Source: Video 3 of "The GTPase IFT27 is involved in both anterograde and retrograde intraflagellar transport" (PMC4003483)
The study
The authors examine what IFT27, a member of the IFT-B protein complex, does in intraflagellar transport in Trypanosoma brucei. They deplete it by tetracycline-inducible RNAi and express RNAi-resistant versions, normal or with point mutations predicted to lock the protein in its GTP- or GDP-bound form.

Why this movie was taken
To follow one mutant in living cells. Procyclic IFT27 RNAi cells express RNAi-resistant IFT27 with the Q67L mutation (predicted GTP-locked, active), fused to YFP; the grey signal is this YFP fusion. The caption lists non-induced cells (endogenous IFT27 present) and cells induced for 3 days (endogenous IFT27 depleted). The first and last frames show different fields and picture formats, so the two conditions are probably shown one after the other, in that order; the frames shown carry no labels to confirm this. Epifluorescence at room temperature, one frame every 250 ms for 30 s per acquisition. The file repeats many frames. No clock or scale bar is visible.

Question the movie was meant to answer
Where is the Q67L protein in the cell, does it move, and does this differ with and without endogenous IFT27?

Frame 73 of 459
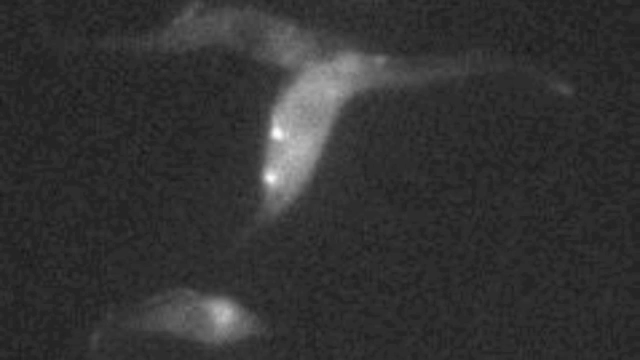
Each procyclic trypanosome builds a flagellum from a basal body near its posterior end, and the flagellum runs attached along the cell toward the anterior tip. Intraflagellar transport (IFT) serves it: in other work, IFT proteins gather at the flagellar base, kinesin-2 carries them to the tip as trains, and dynein returns them. IFT27 is a small GTPase within IFT-B, so its nucleotide state could control whether it joins the trains. The Q67L fusion tests whether a predicted GTP-locked form can do so. The opening title card reads "Non induced", so endogenous IFT27 is still present in these cells.

Here the central cell holds much of its Q67L::YFP in the cytoplasm, which glows diffusely, but concentrates some in two sharp foci along one side of its broader end. These are probably two flagellar bases in a cell duplicating its flagellum before division, although this label alone cannot identify basal bodies. The faint spot at the far end of its thin extension may be protein at the flagellar tip. The smaller neighbour has one broader concentration, probably a base out of focus. The GTP-locked protein therefore appears able to reach the base, where trains are assembled, but a single frame cannot show whether it travels.

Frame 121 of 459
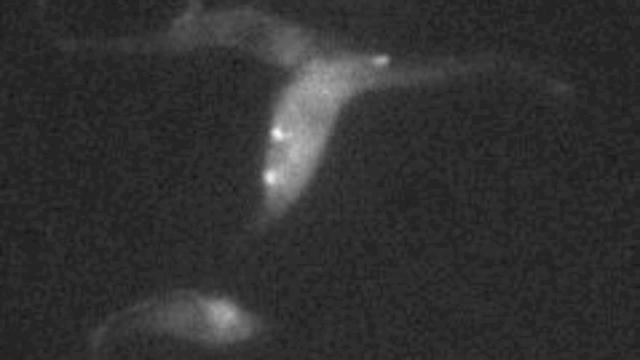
The dividing cell now shows Q67L::YFP at a third site. A patch near where the broad cell body narrows was faint at first and has become a bright, compact spot. If the two basal foci are flagellar bases, the patch is probably the tip of the shorter, still-growing new flagellum, where arriving IFT trains collect and are remodelled before returning. That supports the duplicating-cell reading. The more anterior base stays steady, while the posterior one dims and blurs by about a quarter, then recovers, either by exchanging protein or by briefly leaving focus.

The patch alternates between a short spot and a streak stretching back toward the cell body, and the streak closes up toward the spot as it brightens, which fits material arriving from the base. Beyond it, a faint spot that must lie in the older flagellum shifts step by step toward the anterior, and a patch in the smaller neighbour's flagellum also moves away from its body. These are probably outward trains, followed over short stretches only; no train is seen going from base to tip.

The distal spot, perhaps the older flagellum's tip, dims by about a third while the cytoplasm loses only a few per cent, so bleaching is not enough to explain it; protein departure or defocus could.

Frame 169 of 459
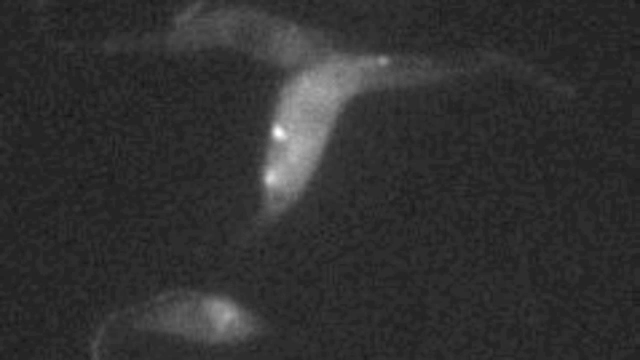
The predicted GTP-locked protein is carried outward along the flagellum even with endogenous IFT27 present. In the smaller neighbour, a patch of Q67L::YFP just past the body moves in successive images down the curved flagellum and spreads into a long streak on its far part, while a second, weaker patch follows from nearer the base. Steady movement away from the base, in a cell that holds still, is what outward trains should look like. By the end the flagellum shows as a continuous faint line.

In the dividing cell, faint label emerges beyond the probable new tip and advances slowly toward the anterior, so it is probably a train in the older flagellum, which runs alongside the new one. At the new tip itself, the patch fades, briefly draws out into a streak, then ends as a smaller, dimmer spot. The more anterior base stays bright and the cytoplasm hardly dims, so bleaching does not explain the loss. Protein leaving faster than it arrives would fit, although no returning spot is seen and a slight tilt out of focus remains possible. The base nearer the posterior end, where trypanosomes are known to place the new flagellum, weakens slightly but keeps its pool.

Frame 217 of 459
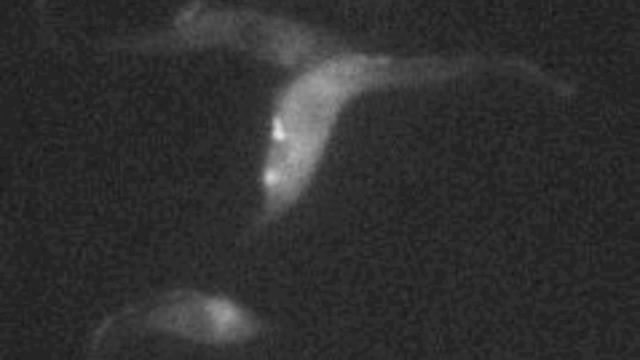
The GTP-locked protein is now travelling outward in the older flagellum. A faint Q67L::YFP spot appears on the thin extension just beyond the probable new tip and moves anteriorly in every successive image, past the extension's bend and onto its descending end. Only the older flagellum reaches that far, so this is very probably an outward train. It covers more than a quarter of that flagellum during the interval, and its steady advance argues against a focus change.

Meanwhile the more anterior focus, compact for most of the interval, ends drawn out along the cell edge toward the anterior, the path its flagellum should take. A train leaving the base, or one returning and merging with the pool, would look like this; the shape alone cannot tell which.

At the new tip, Q67L::YFP brightens briefly, spreads into a short bar, then fades to a weak streak over the second half. Both basal pools persist, so net departure is plausible, though defocus remains possible. The older flagellum's far end brightens again near the close, ahead of the spot being followed, perhaps from an earlier arrival; this recovery also rules out bleaching as the sole cause of its earlier dimming. The neighbour's flagellum keeps passing label outward.

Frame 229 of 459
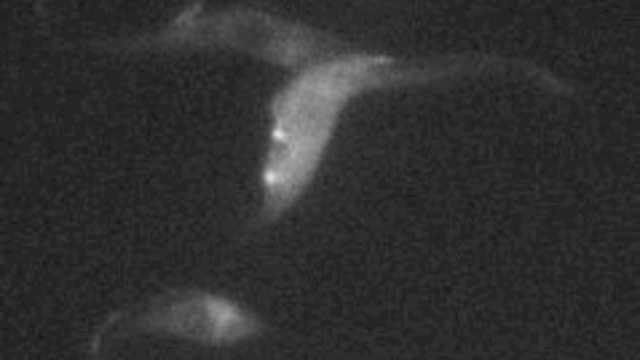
The train in the older flagellum nears the tip. The Q67L::YFP streak followed past the bend reaches the last part of the thin extension and ends close to the flagellum's end, completing a visible run from beside the new tip almost to the old one. The GTP-locked protein can therefore be carried to the far end of a mature flagellum while endogenous IFT27 is present.

The extra label ahead of the older flagellum's base clears too: it lies slightly farther along the cell edge as it weakens, leaving a compact focus. That favours a train leaving the base and being lost against the cytoplasmic glow over one returning and merging with the pool, though the shift is small.

At the new tip, the faint bar becomes clearer and ends as a short streak along the cell edge. This recovery rules out bleaching as the sole cause of the earlier loss and fits repeated delivery, although part of the streak could be label passing in the neighbouring older flagellum, and a small gain in focus could contribute. The smaller neighbour again carries a streak onto its distal flagellum. No returning train can be made out in either cell.

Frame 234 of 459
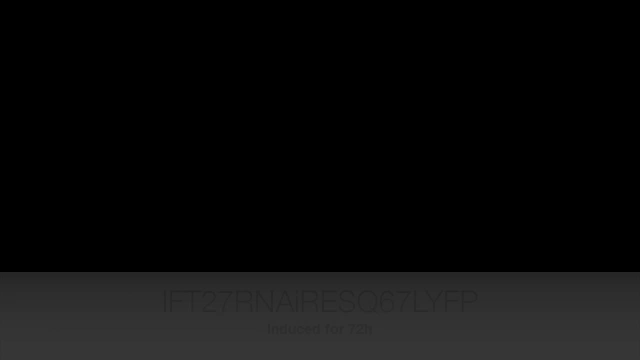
The experiment now moves to cells that have had 72 h to lose their endogenous IFT27. The title card reading "Induced for 72h" shows no cells, so the vanished signal is not a biological change. The dividing cell and its neighbours were the non-induced cells, with endogenous IFT27 present.

Tetracycline switches on double-stranded RNA that destroys endogenous IFT27 mRNA but spares the RNAi-resistant Q67L message. Over three days, turnover and dilution through successive divisions should remove most of the existing protein, although this movie does not measure that loss.

In the first cells, Q67L::YFP could have ridden on trains kept working by endogenous IFT27. The coming cells test whether it can support transport itself. Flagella of normal length with labelled bases and moving spots would argue that it can; short or missing flagella, or protein stalled inside them, would argue against.

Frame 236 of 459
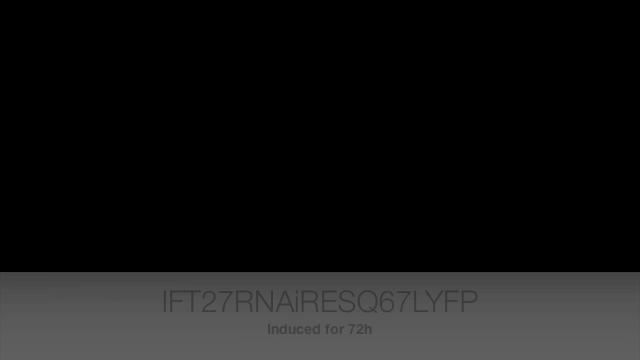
No trypanosome is in view, so nothing can be said yet about Q67L::YFP without endogenous IFT27. The title card only becomes more legible, confirming the RNAi-resistant Q67L fusion and 72 h of induction; its brightening is not YFP signal.

One refinement to the last note's test is that not every flagellum would be equally informative. In other work, trypanosomes that lose IFT proteins often keep flagella they have already built but fail to assemble new ones. A long flagellum could therefore be inherited from before the depletion, whereas a new flagellum growing in a duplicating cell, or Q67L::YFP moving along the shaft, would be stronger evidence that the GTP-locked protein supports transport.

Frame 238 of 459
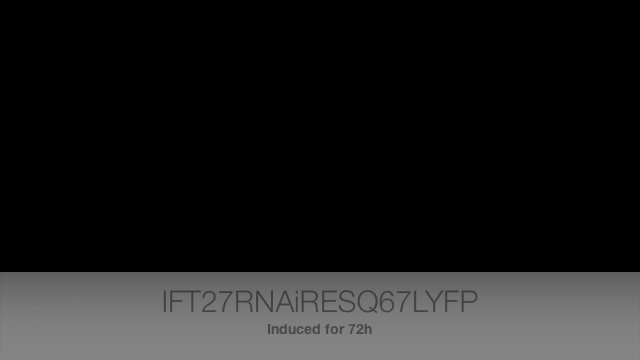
No trypanosome has appeared yet, so Q67L::YFP has not visibly changed. The title card is still fading in, which says nothing about YFP level or the effect of depletion.

The coming cells can also be compared for how the protein is shared out. In other work, IFT27 pairs with IFT25 and joins IFT-B as that dimer. In the non-induced cells, Q67L::YFP probably competed with endogenous IFT27 for those partners, which could partly explain the large cytoplasmic pool. If the GTP-locked protein is competent, removing its competitor might shift more of it to the flagellar bases and shaft. A cytoplasmic glow that stays strong would be less decisive, because simple overexpression could also produce it.

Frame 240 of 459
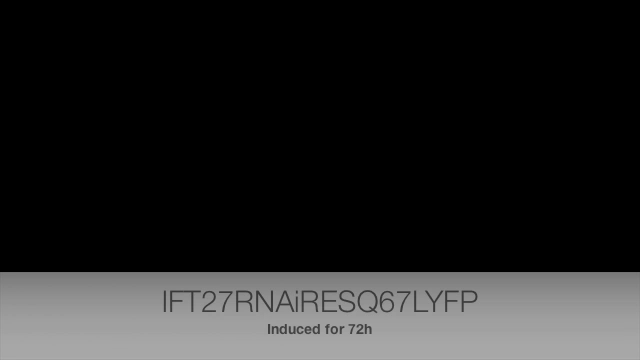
The Q67L cells have still not come into view, so there is no new evidence on whether the GTP-locked protein works without endogenous IFT27. Only the title card has brightened, and that is not YFP signal.

When the cells appear, where the protein sits could separate two kinds of failure. In other work, losing kinesin-2 or most IFT-B proteins blocks outward transport, leaving new flagella very short or absent, whereas losing dynein or IFT-A blocks the return, so short flagella fill with IFT-B material. If Q67L could not replace IFT27, Q67L::YFP confined to the base would suggest that trains cannot enter, and a short, brightly packed flagellum would suggest that they enter but cannot come back. A long flagellum with discrete spots moving both ways would argue against both failures.

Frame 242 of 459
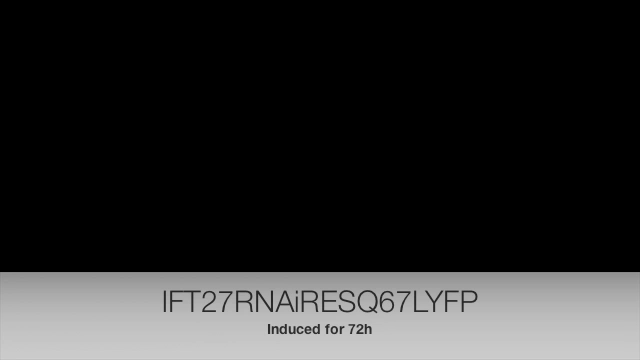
The induced trypanosomes are still out of view, so Q67L::YFP gives no new evidence. Only the title card has brightened.

The coming cells also test whether IFT27 must cycle between nucleotide states. In many small GTPases, the glutamine equivalent to Q67 helps position the water that attacks GTP, so changing it to leucine usually slows hydrolysis and holds the protein in its active shape. If Q67L::YFP still travels out and back once endogenous IFT27 is depleted, the GTP-bound form is probably enough for transport, and a round of hydrolysis is unlikely to be needed for each trip. If it goes out but stays at the tip, hydrolysis might be needed for turnaround or return. Both readings assume that the mutation really locks the protein and that little endogenous IFT27 remains, neither of which this movie measures.

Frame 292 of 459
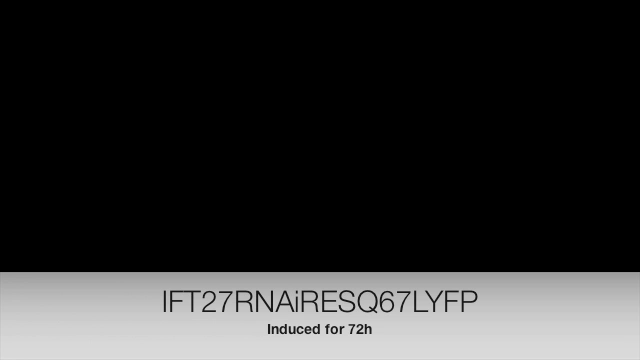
No induced trypanosome is in view yet, so Q67L::YFP still gives no evidence about transport without endogenous IFT27. The title card has passed its brightest point and begun to fade, which is not loss of YFP; the induced cells should follow.

Known IFT speeds set what to look for. In other work on procyclic trypanosomes at 27 °C, trains move outward at about 2.4 µm per second, with a slower group at 1.5, and return at 5 to 5.6, along a flagellum of about 22 µm [PMC4015504]. The non-induced section held only 27 different images, under 7 s at 250 ms each, so it is a short piece of a 30 s acquisition and long enough for most, but not all, of an outward trip. In it, the train in the older flagellum covered on average about 3% of that flagellum per image, near 2.6 µm per second if the flagellum is 22 µm long and the images are consecutive. That is a normal outward speed and the benchmark for the induced cells. Returning trains are also usually smaller and fainter, so failing to see them would be weak evidence that the GTP-locked protein cannot come back, unless it also builds up at the tip.

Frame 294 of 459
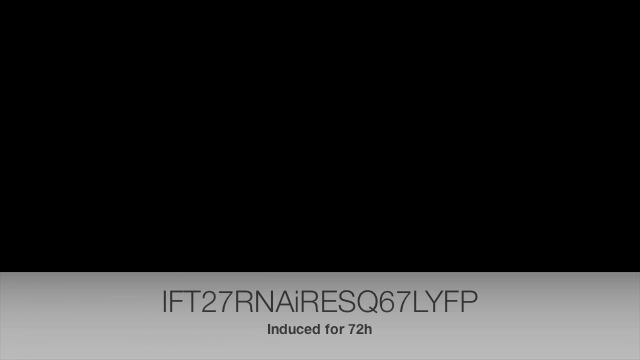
The induced trypanosomes are still hidden, so Q67L::YFP shows no new behaviour. The title card simply keeps fading, which says nothing about the protein's abundance.

Cell shape will offer a second readout when they appear. In other work, a new trypanosome flagellum and its attachment zone help set the length of the daughter cell and where division begins, and daughters that inherit a short flagellum, or none, are usually small and often misshapen. Because 72 h spans several division cycles, many cells should by then carry flagella built after depletion began. Long, slender cells with full-length flagella would therefore suggest that the GTP-locked protein supports assembly, while small, stumpy cells would suggest that it does not. One or two cells would be weak evidence, since knockdown can vary between cells and an old flagellum can persist.

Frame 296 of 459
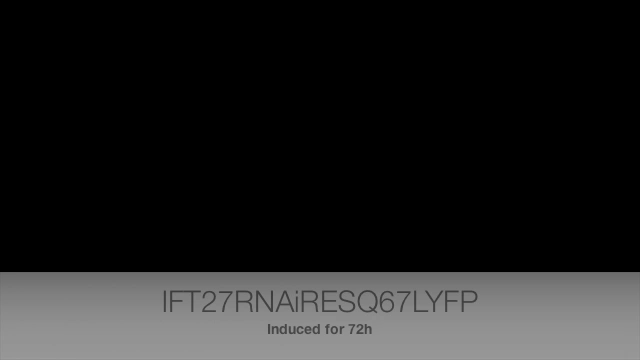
The induced trypanosomes are still out of view, so Q67L::YFP gives no new evidence about transport without endogenous IFT27. Only the title card has dimmed further, which is not a loss of YFP.

One caution applies to the earlier note on nucleotide cycling. In other work, purified Chlamydomonas IFT27, bound to IFT25, hydrolyses GTP only slowly by itself. If the trypanosome protein is similar and no helper protein speeds it up, normal IFT27 might remain GTP-bound for much longer than a single trip along the flagellum. Q67L would then differ little from the normal protein on that timescale. Normal-looking movement in the induced cells would therefore show that the predicted GTP-locked form is competent, but it would not reveal whether normal IFT27 hydrolyses GTP during transport. The GDP-locked mutant is needed to test whether GTP binding itself is required.

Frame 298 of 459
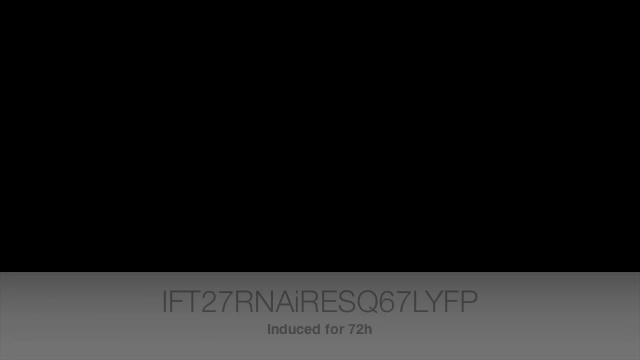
The induced trypanosomes have still not appeared, so Q67L::YFP gives no new evidence about transport without endogenous IFT27. Only the title card keeps fading, which says nothing about protein level.

The label will report more than the location of Q67L itself. IFT27 has no motor of its own, so any Q67L::YFP spot travelling steadily along a flagellum would probably be riding on an IFT-B train driven by kinesin-2 or dynein. Movement in both directions would therefore suggest that the rest of the machinery still assembles and runs. The reverse inference is weaker. If the flagellum looked unlabelled, Q67L could have failed to join trains that still run, or the trains themselves could have stopped, and YFP on IFT27 alone could not tell these apart. Flagellum length in newly built flagella, or a second IFT marker, would be needed.

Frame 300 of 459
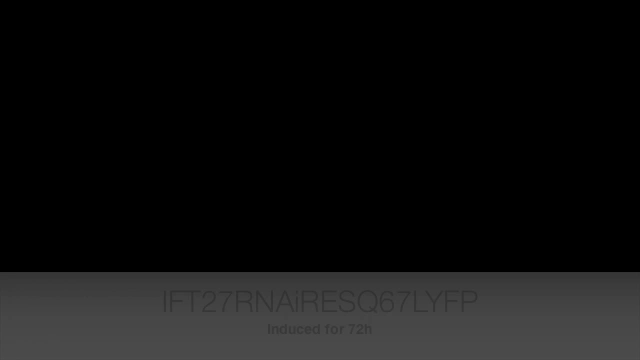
The induced trypanosomes are still out of view, so Q67L::YFP gives no new evidence about transport without endogenous IFT27. The title card has nearly faded out, which says nothing about protein level.

Even normal-looking movement would leave one part of IFT27's function untested. In mouse cells, cilia can form without IFT27, but BBSome proteins and some signalling receptors build up inside them, because IFT27 helps clear this cargo. If trypanosome IFT27 has a similar role, the GTP-locked protein could ride on trains and support a full-length flagellum yet still handle some cargo poorly. Q67L::YFP shows where the GTPase itself goes, not what the trains carry, so detecting such a defect would need labelled cargo or BBSome proteins.

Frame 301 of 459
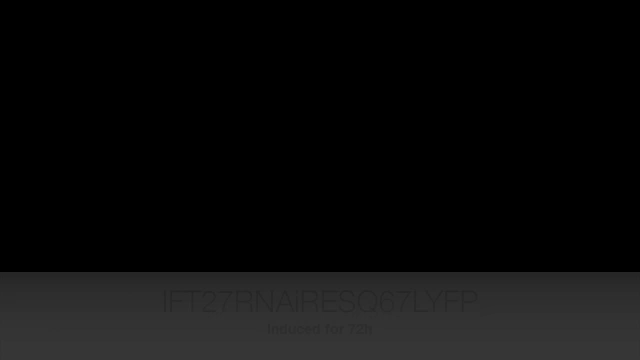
The induced trypanosomes have still not appeared, and the title card has only dimmed further, so where Q67L::YFP goes without endogenous IFT27 remains untested.

When they do appear, the fairest comparison will be within each cell: how bright the flagellar base, shaft and tip are relative to that cell's own cytoplasm. Overall brightness will say less, because expression can vary between cells and the two acquisitions may differ in focus or display scaling. If depletion frees IFT25 and places in IFT-B for the GTP-locked protein, its share at the base and along the flagellum should rise relative to the cytoplasm. An unchanged share would not show that Q67L fails, since it may already fill most of those sites in non-induced cells.

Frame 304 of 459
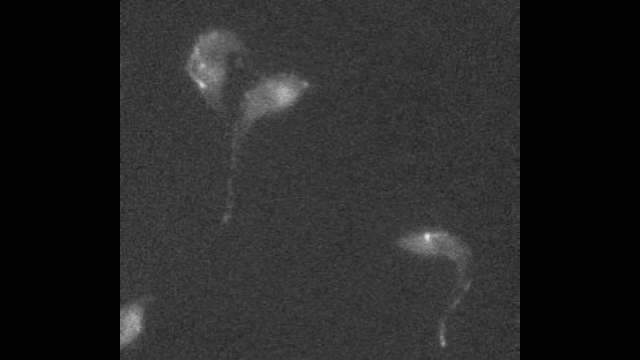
With endogenous IFT27 presumably depleted after 72 h of RNAi, the GTP-locked protein still appears to reach the flagellar base and enter the flagellum. The clearest whole cell has a compact Q67L::YFP focus in its broad posterior part, probably the base, and patchy signal along its thin anterior extension, brightest near the far end. Its neighbour also has a long, faintly labelled extension, with a diffuse concentration in the body that may be a base out of focus. The curled cell carries several foci and a streak along one edge, which could be flagellar bases or trains.

The two extended cells are slender rather than stumpy, and neither shows a short, brightly packed flagellum. This weighs against a severe block in either direction, although inherited flagella or incomplete knockdown remain possible. The distal signal could be trains turning around, slowed return, or better focus there. The cytoplasmic pool persists, and one image cannot show movement.

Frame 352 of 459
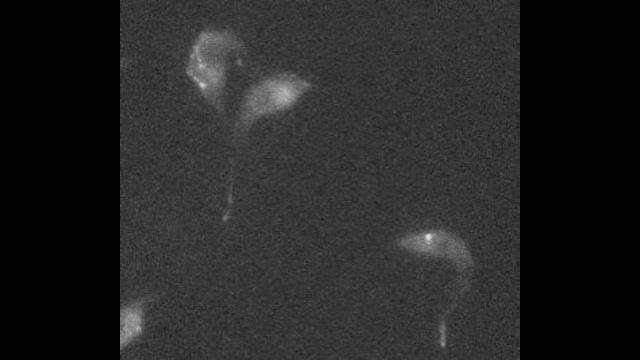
The GTP-locked protein is carried outward by trains after 72 h of depletion. In the clearest cell, a bright Q67L::YFP streak on the shaft just past the body's bend moves toward the tip in every successive image and merges with the distal segment by the end. A fainter spot follows behind it, and as the interval closes a new, larger streak emerges at the outer edge of the bend. In the neighbour, a spot halfway down the thin extension also moves steadily to near the tip. The basal focus and flagellar tip of the clear cell stay in place, so cell movement does not explain this, and a focus change would not carry separate spots along two flagella together.

The leading trains cover roughly 4% of the clear cell's flagellum per image, similar to the fastest part of the run in the older flagellum of the non-induced cell, so losing endogenous IFT27 has not visibly slowed outward travel of the GTP-locked form.

The near and middle shaft darken once the train has passed, and the distal segment gains a longer, more even streak. It does not swell with label, which weighs against a severe return block. The basal focus stays bright. No returning train is visible, but returning trains are small and fast, so that says little.

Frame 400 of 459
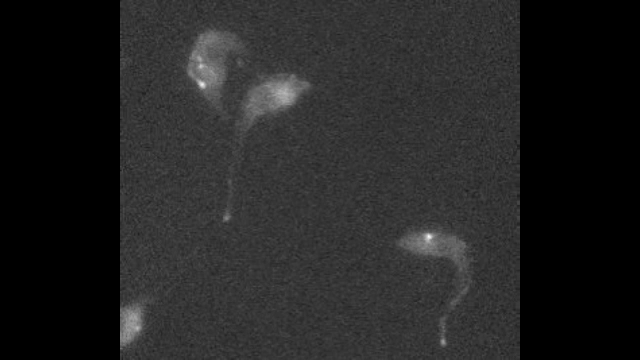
After depletion, the GTP-locked protein is delivered along the flagellum again and again. In the clearest cell, the large Q67L::YFP streak that appeared at the outer edge of the bend advances in every image, passing over the previously dark middle shaft and ending about three-fifths of the way from base to tip. A fainter train runs ahead of it into the distal part. Their separate, parallel paths make this a series of outward trains and not a single drift or a travelling focus change.

The neighbour does the same. Its first spot reaches the tip, and the tip spot then brightens by nearly half, as delivery predicts. A second spot starts near the body and is two-thirds of the way down the visible shaft by the end.

In the clear cell the distal streak meanwhile shrinks to a fainter line with a brighter, compact tip spot. Some of the earlier train's material has therefore moved into the tip, and some may already have returned, though no returning train can be seen. The basal focus persists throughout. Continued launching argues against stalled entry, and the lack of steady distal accumulation against a severe return block.

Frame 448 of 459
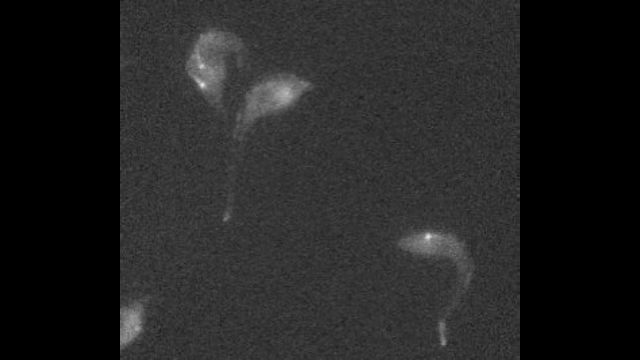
The large train reaches the distal flagellum of the clear depleted cell. Its Q67L::YFP streak slides down the middle shaft, which clears from the bend toward the tip behind it, and ends within the distal segment as a solid bright bar. Taken with the last interval, one train has now been followed from where the flagellum leaves the bend almost to the tip. It covers about 3.6% of the flagellum per image, roughly 3 µm per second if the flagellum is about 22 µm long and the images are consecutive, close to the outward speeds known from other work. A weaker train has meanwhile set out past the bend, and the basal focus is at times drawn out toward the flagellum, as if releasing another.

The bar probably forms because the arriving train overlaps protein already waiting at the tip before turnaround. No spot is seen coming back.

In the neighbour, a second train also runs down the shaft to near the tip, after which the shaft dims; its tip spot still weakens overall, so protein probably leaves or disperses there despite the delivery. The clear cell's base and the curled cell's foci persist. Overall, Q67L enters flagella and travels outward with or without endogenous IFT27; return remains unproven.

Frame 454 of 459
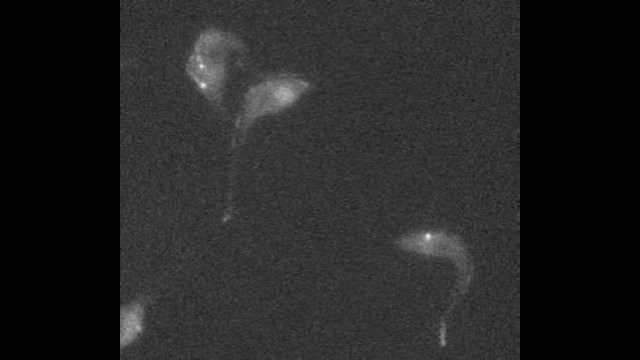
Trains are still advancing in the depleted cells, though this short interval adds only one new image. In the clearest cell, the rear of the distal bar of Q67L::YFP clears while the part nearer the tip brightens slightly, and the bar's total signal hardly changes. The large train is therefore probably moving into the tip, with no visible loss from the flagellum. The compact tip spot holds its brightness. Behind it, the weaker train just past the bend moves a little farther along the shaft. No spot moves back toward the base.

In the neighbour, the tip stays weakly labelled, while a faint streak where the flagellum leaves the cell body reaches slightly farther along the shaft. This could be a train entering, but the difference is close to the noise. The basal focus in the clear cell and the two main foci in the curled cell persist, so the presumed basal pools are not exhausted. Entry and outward travel are well supported after depletion; return remains unproven.

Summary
Trypanosomes build and service the flagellum by intraflagellar transport: in other work, trains carrying IFT-B, which includes IFT27, leave a pool at the base, travel to the tip and return. Here Q67L::YFP reports where a predicted GTP-locked IFT27 goes. Each image is held for six frames, so the two sections show 27 and 26 different images, under 7 s each at 250 ms per image, and not the full 30 s acquisitions.

In cells labelled non-induced (frames 73–229), much of the protein stays in the cytoplasm. A probably duplicating cell keeps two foci, likely flagellar bases. Signal at the probable tip of its new flagellum rises by 121, falls to a weak streak by 217 and partly recovers by 229. A spot moves outward along its older flagellum from beside the new tip to near the old tip (175–229), and the smaller neighbour also sends patches outward (121–157 and later).

A title card (234–301) announces 72 h of induction. In the induced cells (304–454), a basal focus persists and label reaches the far end of long flagella. In the clearest cell, several trains move outward; the largest is followed from the bend to the distal segment (358–454). Its neighbour carries two trains to or near its tip (322–370 and 370–424).

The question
The movie answers most of it. Q67L::YFP occupies the cytoplasm, the probable flagellar bases and the flagellum in non-induced cells (73–229) and after 72 h of induction (304–454). It moves outward in both, covering on average about 3% of the flagellum per image in the non-induced dividing cell and 3 to 4% in the clearest induced cell. With a 22 µm flagellum and consecutive images that is roughly 2.5 to 3 µm per second, close to known outward IFT (main group 2.4 at 27 °C) [PMC4015504]. Normal IFT27::YFP in the companion movie moves outward in the same way with and without endogenous protein, whereas the predicted GDP-locked form stays diffuse without basal foci. The GTP-locked form therefore appears able to enter flagella and ride outward trains without much endogenous IFT27. Return is unproven: no returning train is detected here, but none is detected in the normal-protein movies examined the same way either. Few cells, unmeasured depletion and possibly inherited flagella keep this provisional.

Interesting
1. In the clearest induced cell, Q67L::YFP gathers in the distal flagellum as trains arrive, thins by 400 while the tip spot brightens, then gathers again by 448. Trains probably wait or are remodelled at the tip before turnaround, or return slowly. Confidence is moderate for delivery and low for the fate at the tip. Full-length acquisitions, with normal IFT27 as control and photobleaching of the shaft to reveal faint returning trains, would test this.

2. At 454 the distal flagellum of the clearest induced cell is nearly as bright as its own cytoplasm and its tip spot is brighter, whereas the far end of the non-induced dividing cell has only about a fifth of its cytoplasm's signal. Depletion may free IFT25 and train sites for Q67L. Confidence is low, since focus, expression and cell-cycle stage differ. Flagellum-to-cytoplasm ratios in many cells, with blots for endogenous IFT27 and the fusion, would test it.

3. The curled induced cell has two main foci (304–454), each with a faint line leading away from it, perhaps two flagella, which would mean that it is duplicating its flagellum after depletion. Confidence is moderate for bases and low for new growth. Basal body and axoneme markers, with new flagellum lengths, would show whether Q67L supports assembly.

